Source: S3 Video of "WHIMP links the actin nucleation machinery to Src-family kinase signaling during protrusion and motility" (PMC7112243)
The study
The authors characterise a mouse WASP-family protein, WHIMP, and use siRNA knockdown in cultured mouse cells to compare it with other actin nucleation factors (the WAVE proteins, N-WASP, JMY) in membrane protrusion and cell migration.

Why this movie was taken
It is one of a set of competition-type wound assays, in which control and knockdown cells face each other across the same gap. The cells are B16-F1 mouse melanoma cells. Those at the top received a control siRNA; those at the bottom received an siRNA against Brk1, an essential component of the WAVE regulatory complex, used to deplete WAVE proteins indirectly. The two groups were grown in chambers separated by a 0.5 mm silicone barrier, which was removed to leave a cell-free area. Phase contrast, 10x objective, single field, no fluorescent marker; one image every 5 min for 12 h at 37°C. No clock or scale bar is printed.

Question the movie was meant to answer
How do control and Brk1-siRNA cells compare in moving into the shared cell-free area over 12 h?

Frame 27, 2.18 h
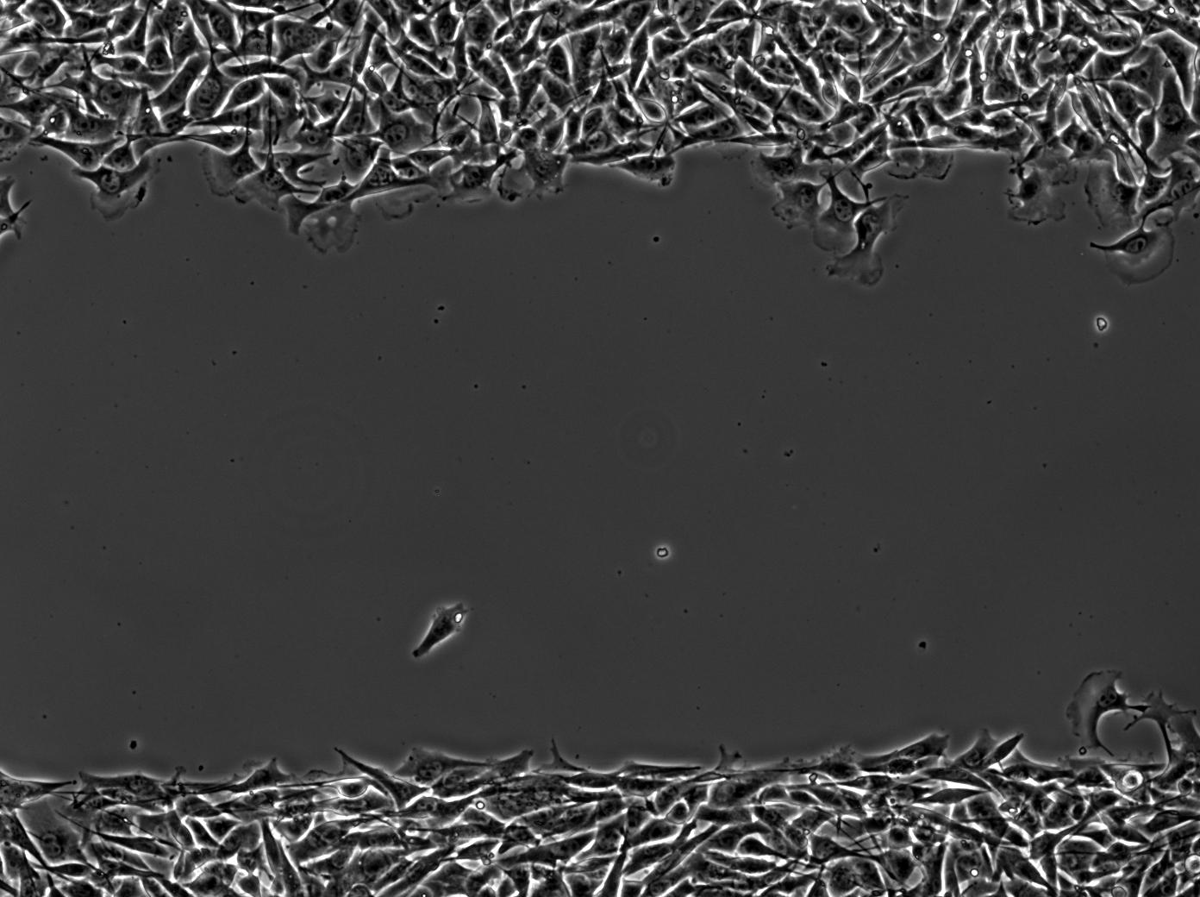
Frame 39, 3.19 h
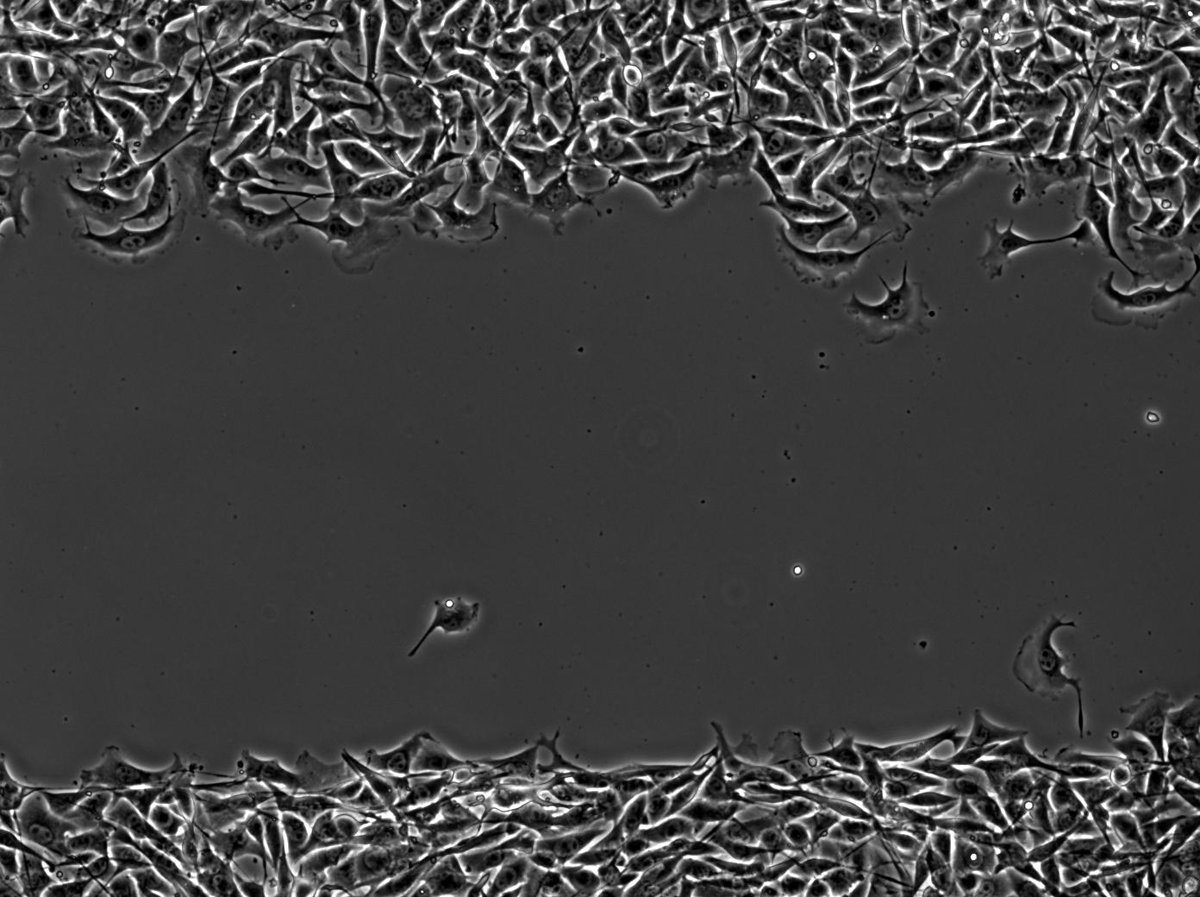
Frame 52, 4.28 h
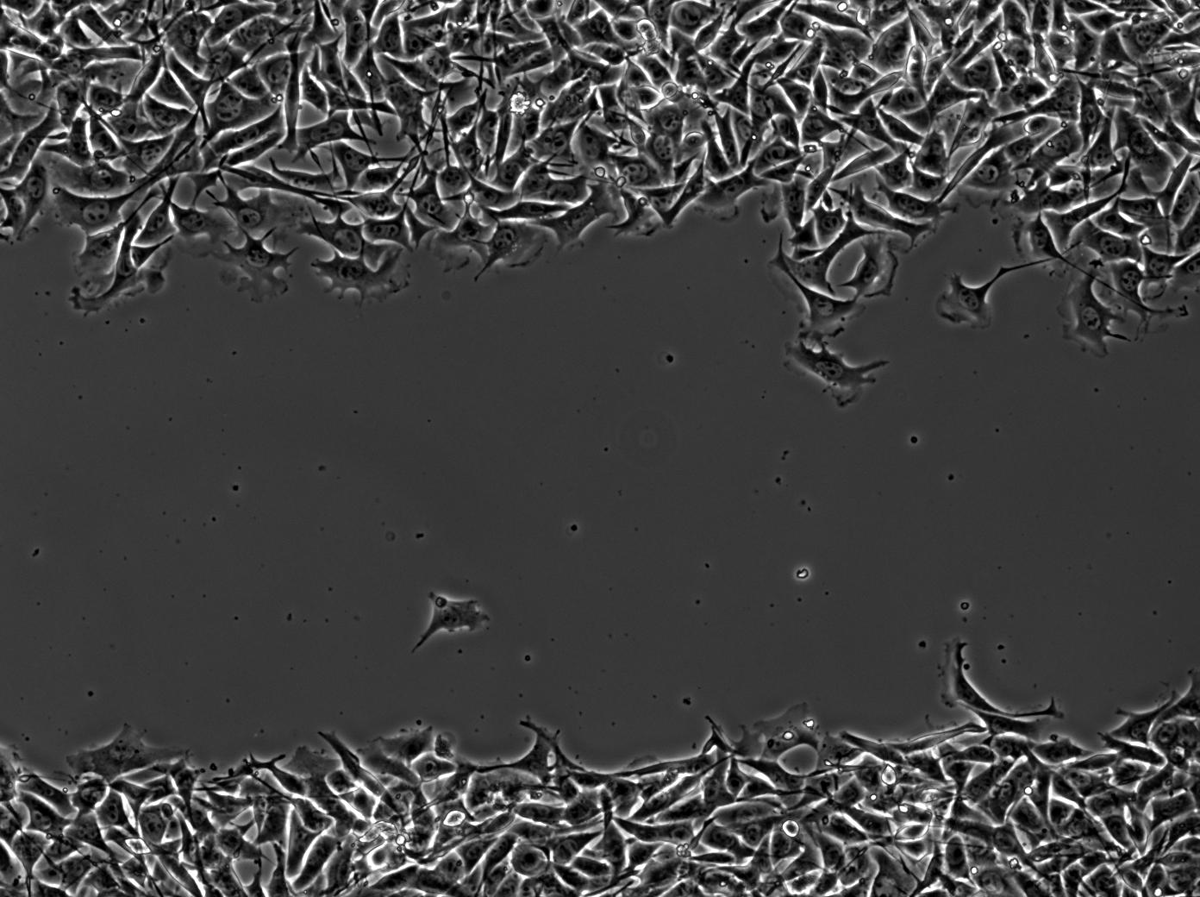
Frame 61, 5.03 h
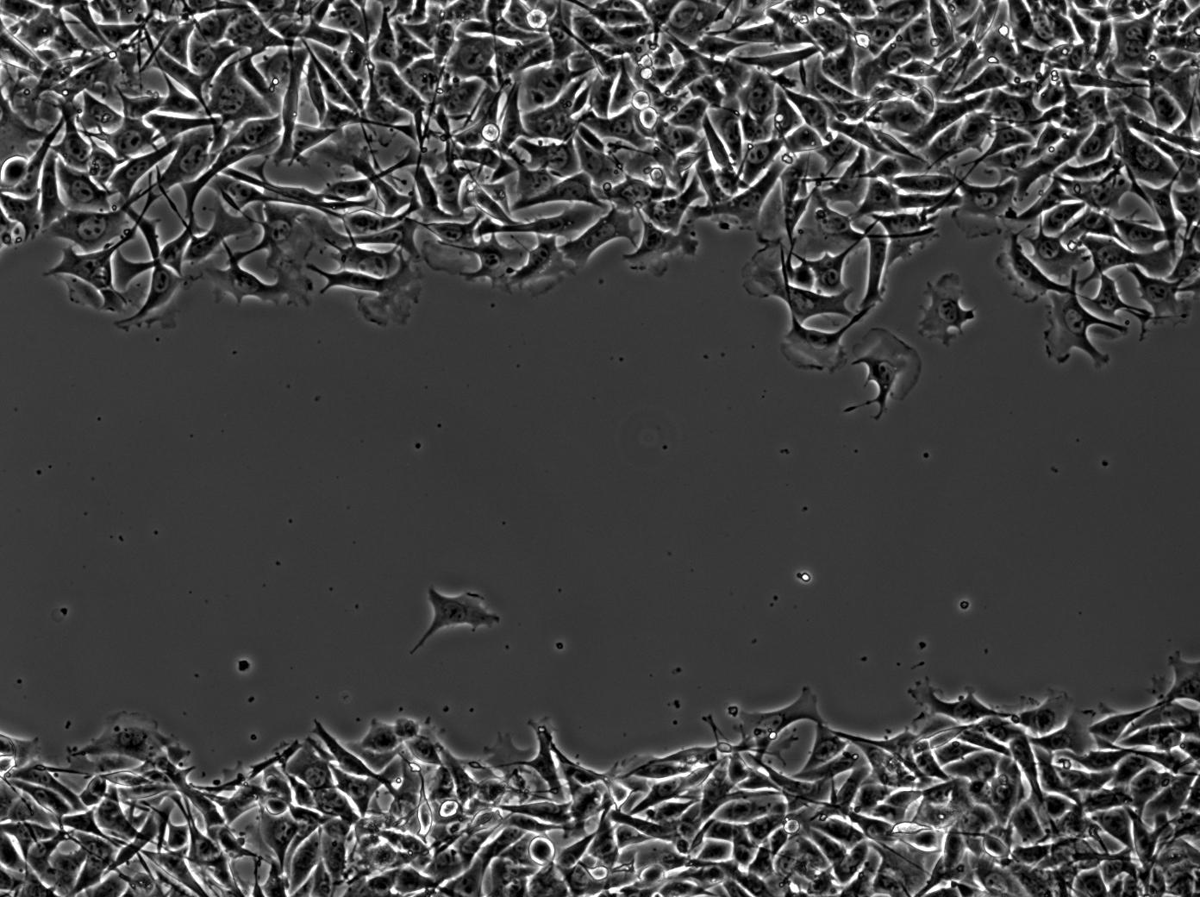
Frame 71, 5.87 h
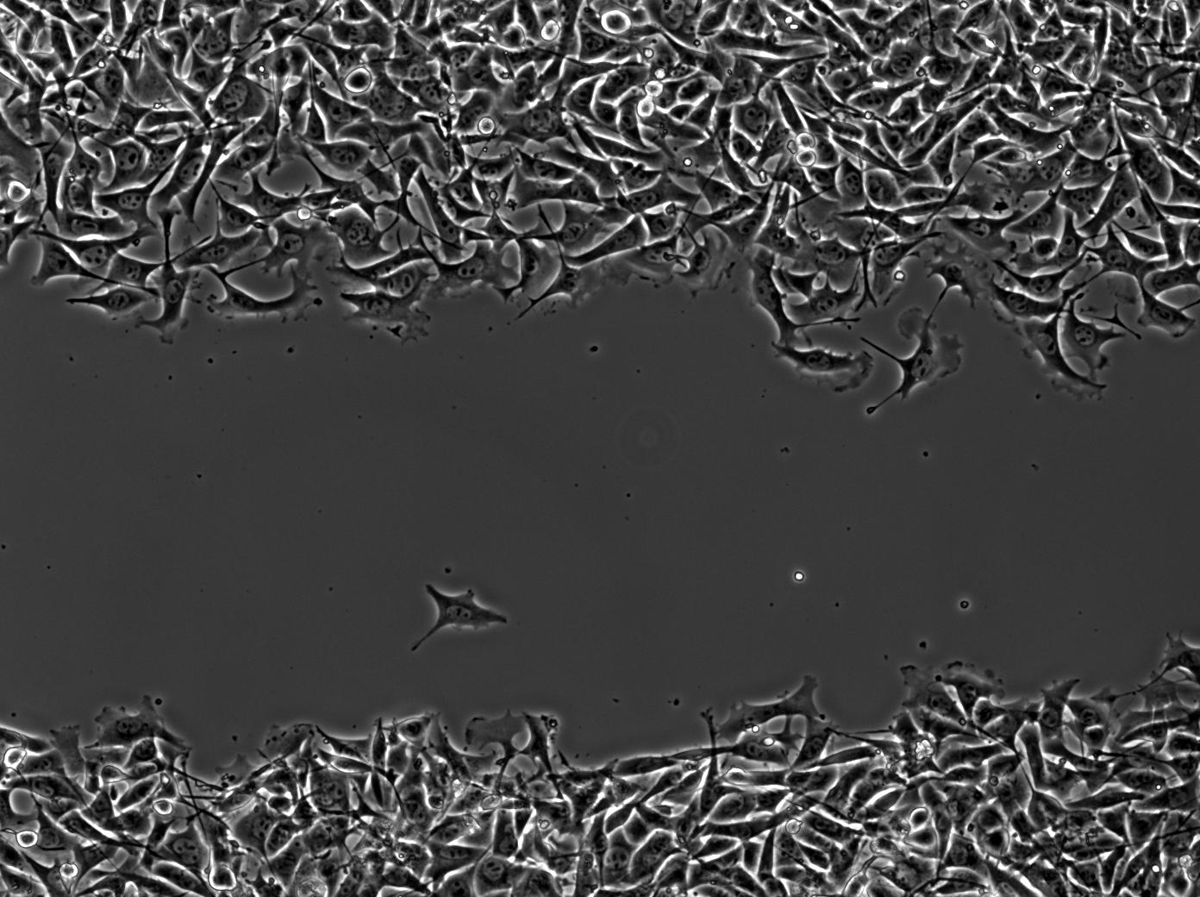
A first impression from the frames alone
Leaders lose outward direction after rear tether release, suggesting that the tether's tension helps keep them polarised. Seen: several cells move outward while a taut tail ties them to their sheet, then lose direction once it is gone. The control cell on the long process advances with its fan opposite the tether until about 4.8 h, then becomes compact, repolarises and returns to its margin by 5.9 h. The Brk1-siRNA escapee moves out with a tail to about 3.2-3.4 h, then narrows to a crescent and drifts back. The later freed Brk1-siRNA cell turns and stalls after release at about 8.6 h. The far-right control cell draws in its tail after about 9.1 h and ends as a nearly static rod. The foremost control cell is a partial exception: after its tail snapped near 3.2 h it still gained about 50 µm, but with equal sideways motion. Other systems are known to polarise away from a mechanical pull. Inference: rear tension may hold the front in place, so release, usually counted as a helpful step, would cost direction. The pattern appears on both sides, so it may not need full WAVE activity. Few cells, and loss of neighbour contact occurs together with loss of tension.

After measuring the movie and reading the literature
Cells mostly keep going after tails snap
Of five escaping melanoma cells tracked by hand, three held their outward speed in the half hour after their tail let go, and the two that lost it had slowed or turned beforehand, so tail release was not a general cause of losing direction.

When a cell leaves a wound edge it often drags a tail. The reader proposed that the tail's pull keeps the front pointed outward, so that release costs direction. The decisive test, cutting tails while contact is kept, cannot be run here. What can be tested is order in time: I fixed release frames and tracked nuclei by hand in five cells, three in this movie and two in S1.

Three of five held outward speed in the half hour after release. The foremost control cell went from 58 to 64 um/h and gained about 82 um over 98 min, although it veered sideways after 30 min. When it later headed back, its tails pointed outward, so a tail can follow the direction of travel. In S1, one siWHIMP-a cell went from 48 to 64 um/h and continued for 96 um; some of that rise may be recoil. Another went from 59 to 50, drifting sideways, and reversed about an hour later.

Two of five lost outward motion at release, but had slowed beforehand. The control cell on the long process slowed from 42 to 25 um/h and swung its front past sideways by frames 56-58, while its tether was still attached; the tether parted at 58-59. Its nucleus turned most at release, which is the strongest evidence for the reader. The Brk1-siRNA escapee moved further out after leaving its neighbour; its later tail ended on bare substrate, and it was already moving sideways before the tail retracted.

Two of the reader's examples cannot bear on the idea. The later freed Brk1-siRNA cell met the stray's arm about a frame before release. The far-right 'cell' shows no nucleus and is probably a severed front fragment. In S2, seen by eye only, one cell stalls after detaching and another still points outward as the movie ends.

In four of five cells the turn at release was no larger than usual for that track. The mean speed change, -14 um/h with p=0.19, is too uncertain to exclude an effect. Tails and late turning are therefore real, but no general link to release is shown, and tension was never measured.

The source paper reports directionality of only about 0.2-0.4 in all groups and, in the passages found, nothing on tail release. Tension-directed protrusion is described for Xenopus mesendoderm and contact-dependent polarity for neural crest. I find no secure new case of either.

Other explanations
1. Rear tension holds the front (reader's idea), about 10% as a general cause. For: outward motion reverses at release in 2 of 5 (B, C), and B's turn is large then. Against: 3 of 5 hold outward speed; both reversing cells had slowed and swung their fronts first; C's tail was not on the sheet.
2. Turning leads to release (reverse order), about 45% for B and C only. For: front swing precedes retraction by about 10-20 min. Against: two cells; B's nucleus had not yet turned; C's front angles are noisy.
3. Loss of neighbour contact ends polarity, about 15% as contributor. For: known in neural crest; A and G turn back later. Against: delays of about 1-2 h; C gained ground after leaving its neighbour.
4. Contact with the stray cell explains D, about 70% (1 cell). For: contact about one frame before release. Against: both events fall within one or two frames.
5. E is an anucleate fragment, about 80% (1 case). For: no nucleus over many frames. Against: no DNA stain; a thick body can hide a nucleus.

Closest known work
Nearest opened: PMC11360141 (passages), which models cohesotaxis in Xenopus mesendoderm and cites Weber 2012: tugging at rear cell-cell contacts directs protrusion forward. Same idea as the reader's; differs in cohesive tissue with a cadherin-keratin complex, and the passages read contain no tail-release test. PMC2913244 (opened, a check, passages): single neural crest cells protrude in all directions, grouped cells hold oriented fronts; similar loss of direction when alone, explained by contact. Seen as abstracts only: PMC6863396, low membrane tension at the rear controls retraction; PMC4900667, membrane tension limits secondary fronts in neutrophils; PMC6110746, followers pull on future leaders. Left as new: nothing secure; only unlinked late turning and, in one cell (B), a large turn near release.

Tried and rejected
Automatic masks used only where cells were isolated; disc-limited mask usable for B from f48, poor for C at f29, f35, f39-42. Granule tracking of A good to f45 only (y 299 at f36 to 348 at f45), then lost. Whole-frame registration follows sheet movement, so it does not measure stage drift. Turn at release versus other times on the same track was run, but windows overlap and tracks are short (7-28 windows), so it is weak; no never-tethered moving cells were tracked as a separate control.

